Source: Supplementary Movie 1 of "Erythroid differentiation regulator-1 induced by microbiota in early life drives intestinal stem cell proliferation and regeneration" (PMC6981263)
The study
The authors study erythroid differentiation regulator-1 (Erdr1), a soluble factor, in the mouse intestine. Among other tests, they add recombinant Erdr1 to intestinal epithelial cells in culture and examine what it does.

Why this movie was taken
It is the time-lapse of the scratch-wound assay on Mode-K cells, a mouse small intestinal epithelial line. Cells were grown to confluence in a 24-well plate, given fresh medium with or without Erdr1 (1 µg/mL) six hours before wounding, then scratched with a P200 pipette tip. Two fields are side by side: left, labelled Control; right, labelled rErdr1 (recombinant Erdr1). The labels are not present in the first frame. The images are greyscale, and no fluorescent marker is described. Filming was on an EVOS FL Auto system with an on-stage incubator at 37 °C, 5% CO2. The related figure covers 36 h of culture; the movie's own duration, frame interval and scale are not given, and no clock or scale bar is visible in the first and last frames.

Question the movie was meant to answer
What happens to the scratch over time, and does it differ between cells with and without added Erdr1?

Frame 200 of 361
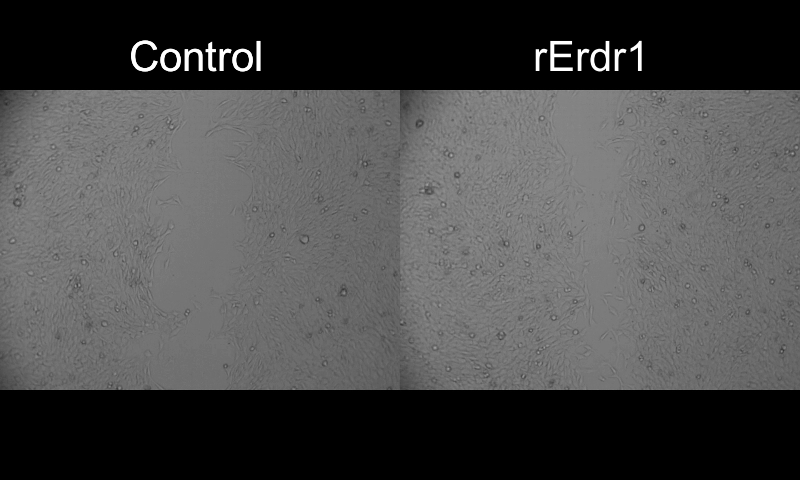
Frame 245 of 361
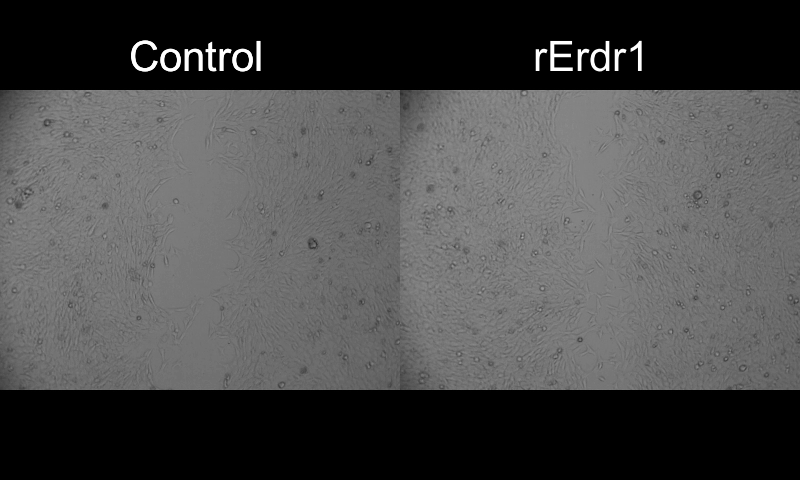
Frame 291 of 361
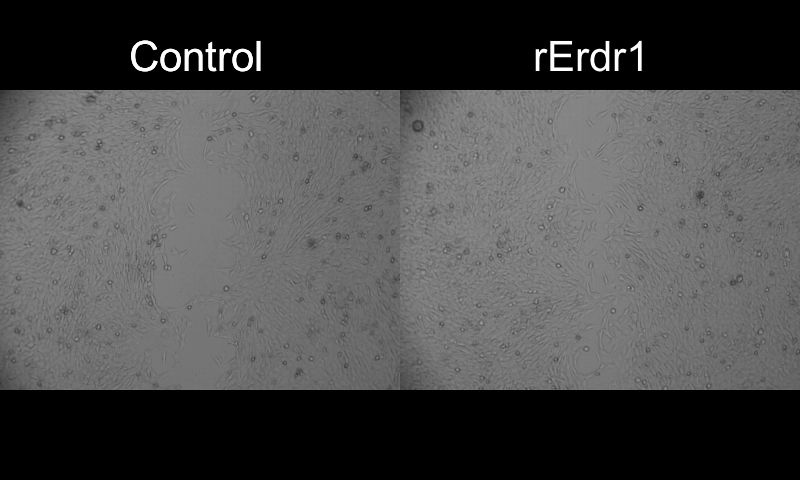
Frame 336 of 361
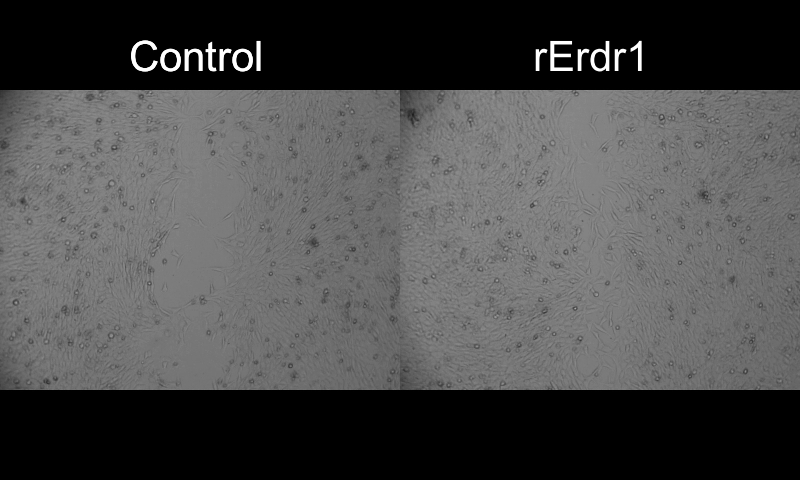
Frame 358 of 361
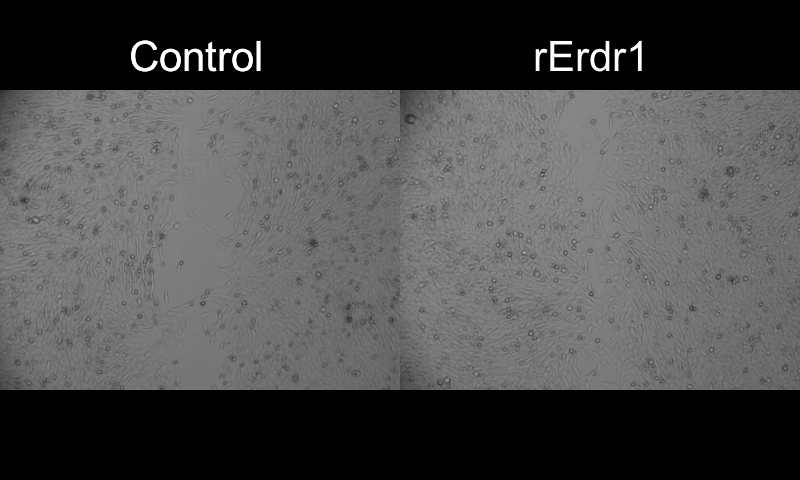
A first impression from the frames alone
Control closure slows with space still open, as persistent round cells build up in both sheets. Seen: control closes steadily to about frame 245, after which its broad pocket shrinks little and about a third of the gap is still clear at frame 358. Over the same period small round cells become clearly more numerous in both sheets and stay in place longer. Known: ageing medium and crowding can reduce motility and survival in culture. Inference: a culture-wide decline may limit the time available for closure, so an early start could be turned into a large endpoint difference without a lasting increase in speed. Parallel cells on the pocket rim are a rival local explanation.

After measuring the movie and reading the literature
Gut-cell sheets slow before round cells accumulate
In one film of two scratched gut-cell sheets, with and without added Erdr1, cells away from the wound moved less and less before long-lasting round cells built up (all 16 areas measured), yet the wide pocket left in the untreated wound did not, as a whole, stop or slow its closing; the cause is untested.

The cause cannot be tested here: there is one field per condition, no viability dye, no medium change and no clock. Two density proxies came out flat, against the crowding explanation I first favoured.

What is seen. The file has 96 distinct images. Round cells rise from about 36 to 196 in control and 42 to 158 with rErdr1, in 16 of 16 far-bank blocks. Early ones usually vanish within a few images; late ones are refound six images later at 0.58 and 0.51, against 0.13 and 0.08 early. That fits dividing cells early and lingering, perhaps shed or dying, cells late, but nothing was stained.

Both sheets also become still. With round cells masked and contrast and noise matched, the decline remains, and imposed warps show that the measure responds to motion. Motion passes half of its change before round cells do in 16 of 16 blocks, all from the same two wells. Accumulation of round cells therefore probably does not start the slowing. Maturation with contact inhibition (about 40%) and ageing medium or stage stress (about 35%) both remain open. The nearest paper opened shows MDCK motility falling before junction maturation.

What is not there is a stalled pocket. The control pocket loses another 25-32% of its width after f242, with late slopes close to earlier ones, 0.71 against 0.62-0.64 px per image, and steady outer rims. Its blocks are mixed: 2-4 of 6 slow, depending on cut-off. Whole-gap slowing, 0.93 to 0.65, comes from outside the pocket, where 6-7 of 8 blocks slow. Most of those rows are still open, so space running out is not enough; falling motility may contribute. The final third is about as fast as the first, so the slowing is from a mid-movie peak.

The head-start idea is not shown. rErdr1 closes about twice as fast at first, and its advantage shrinks. In rows still open it matches control from about image 44, but those are selected slow rows, and matched-width comparisons mix time with treatment.

The paper reports 36 h endpoints and no time course. Its 36 h panels show specks in 4 of 4 conditions, uncounted by me. The supplementary scratch figures were unavailable. This is ordinary behaviour of confluent scratch cultures, useful as a caution about single endpoints.

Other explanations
1. Medium ageing or on-stage stress (about 35% as main cause). For: synchronous in both wells; round cells persist; flat density proxies; medium given 6 h before wounding with no later change described. Against: motion falls long before round cells (16 of 16 blocks), and the pocket keeps closing. Not separable from maturation here.
2. Round-cell death or detachment causes the slowing (about 7%). Against: motion falls first; local correlation with stillness is weak (Spearman 0.02-0.15).
3. Geometry: fast strips bridge and leave the average (about 15% of the whole-gap slowing). For: some rows do close. Against: only 9-77 of 280 control rows are below 12 px at u93, and rows still open slow too. My first draft gave this too much weight.
4. Parallel rim cells hold parts of the pocket (about 40% as a contributor to the pocket being last). For: left wall at y=190 barely moves. Against as a late event: that wall was already still long before f245; the mean rim speed did not fall.
5. Optical or compression artefact explains the motion loss (about 5%). Contrast rises, but masking, noise matching, warps and removal of repeats leave it.
6. Late round cells are dividing cells (about 10%). Early ones mostly vanish within 1-3 images; late ones persist. No stain.
7. Erdr1-driven death at high density, known in lymphoma cells (PMC7178175). Against: fewer late round cells with rErdr1 (158 v 196), one field each.

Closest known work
Nearest: PMC13663687 (opened, passages): MDCK motility falls during crowding about 30 h before junction maturation. Same: motion loss precedes a later change. Different: no wound, no Erdr1, density measured; here density proxies are flat. Left as new: only the order of motion loss and round-cell build-up in one Mode-K scratch movie.
PMC11378474 (opened, passages): review of jamming or extrusion in overcrowded epithelia.
PMC6048990 (opened, passages): scratch repair follows lag, fast and plateau phases; in one bacterial challenge cell death after the plateau left the wound unresolved. Here no clear plateau.
PMC4506581 (opened, passages): fits scratch closure with constant motility and capacity-limited growth. Here motility falls with time.
PMC10514857 (opened, passages): single-field scratch rates are highly variable; limits this movie.
PMC7178175 (opened, passages): ERDR1 review, survival at low and death at high density in lymphoma cells.
PMC7174381 (search abstract only): contact-inhibition colony model.

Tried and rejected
A stalled control pocket: rejected as a whole by three cut-offs, rim tracking and contours, though 2-4 of 6 blocks slow. Rising cell density: two blunt proxies found none. Geometry as the main cause of whole-gap slowing: withdrawn, since rows still open slow too. Integer one-image block matching: too coarse, replaced by three-image masked matching. The lowest fixed texture cut-off failed on compression noise, replaced by temporally filtered texture. Round cells as a local brake: weak correlation. Perimeter-normalised speed: too dependent on segmentation.

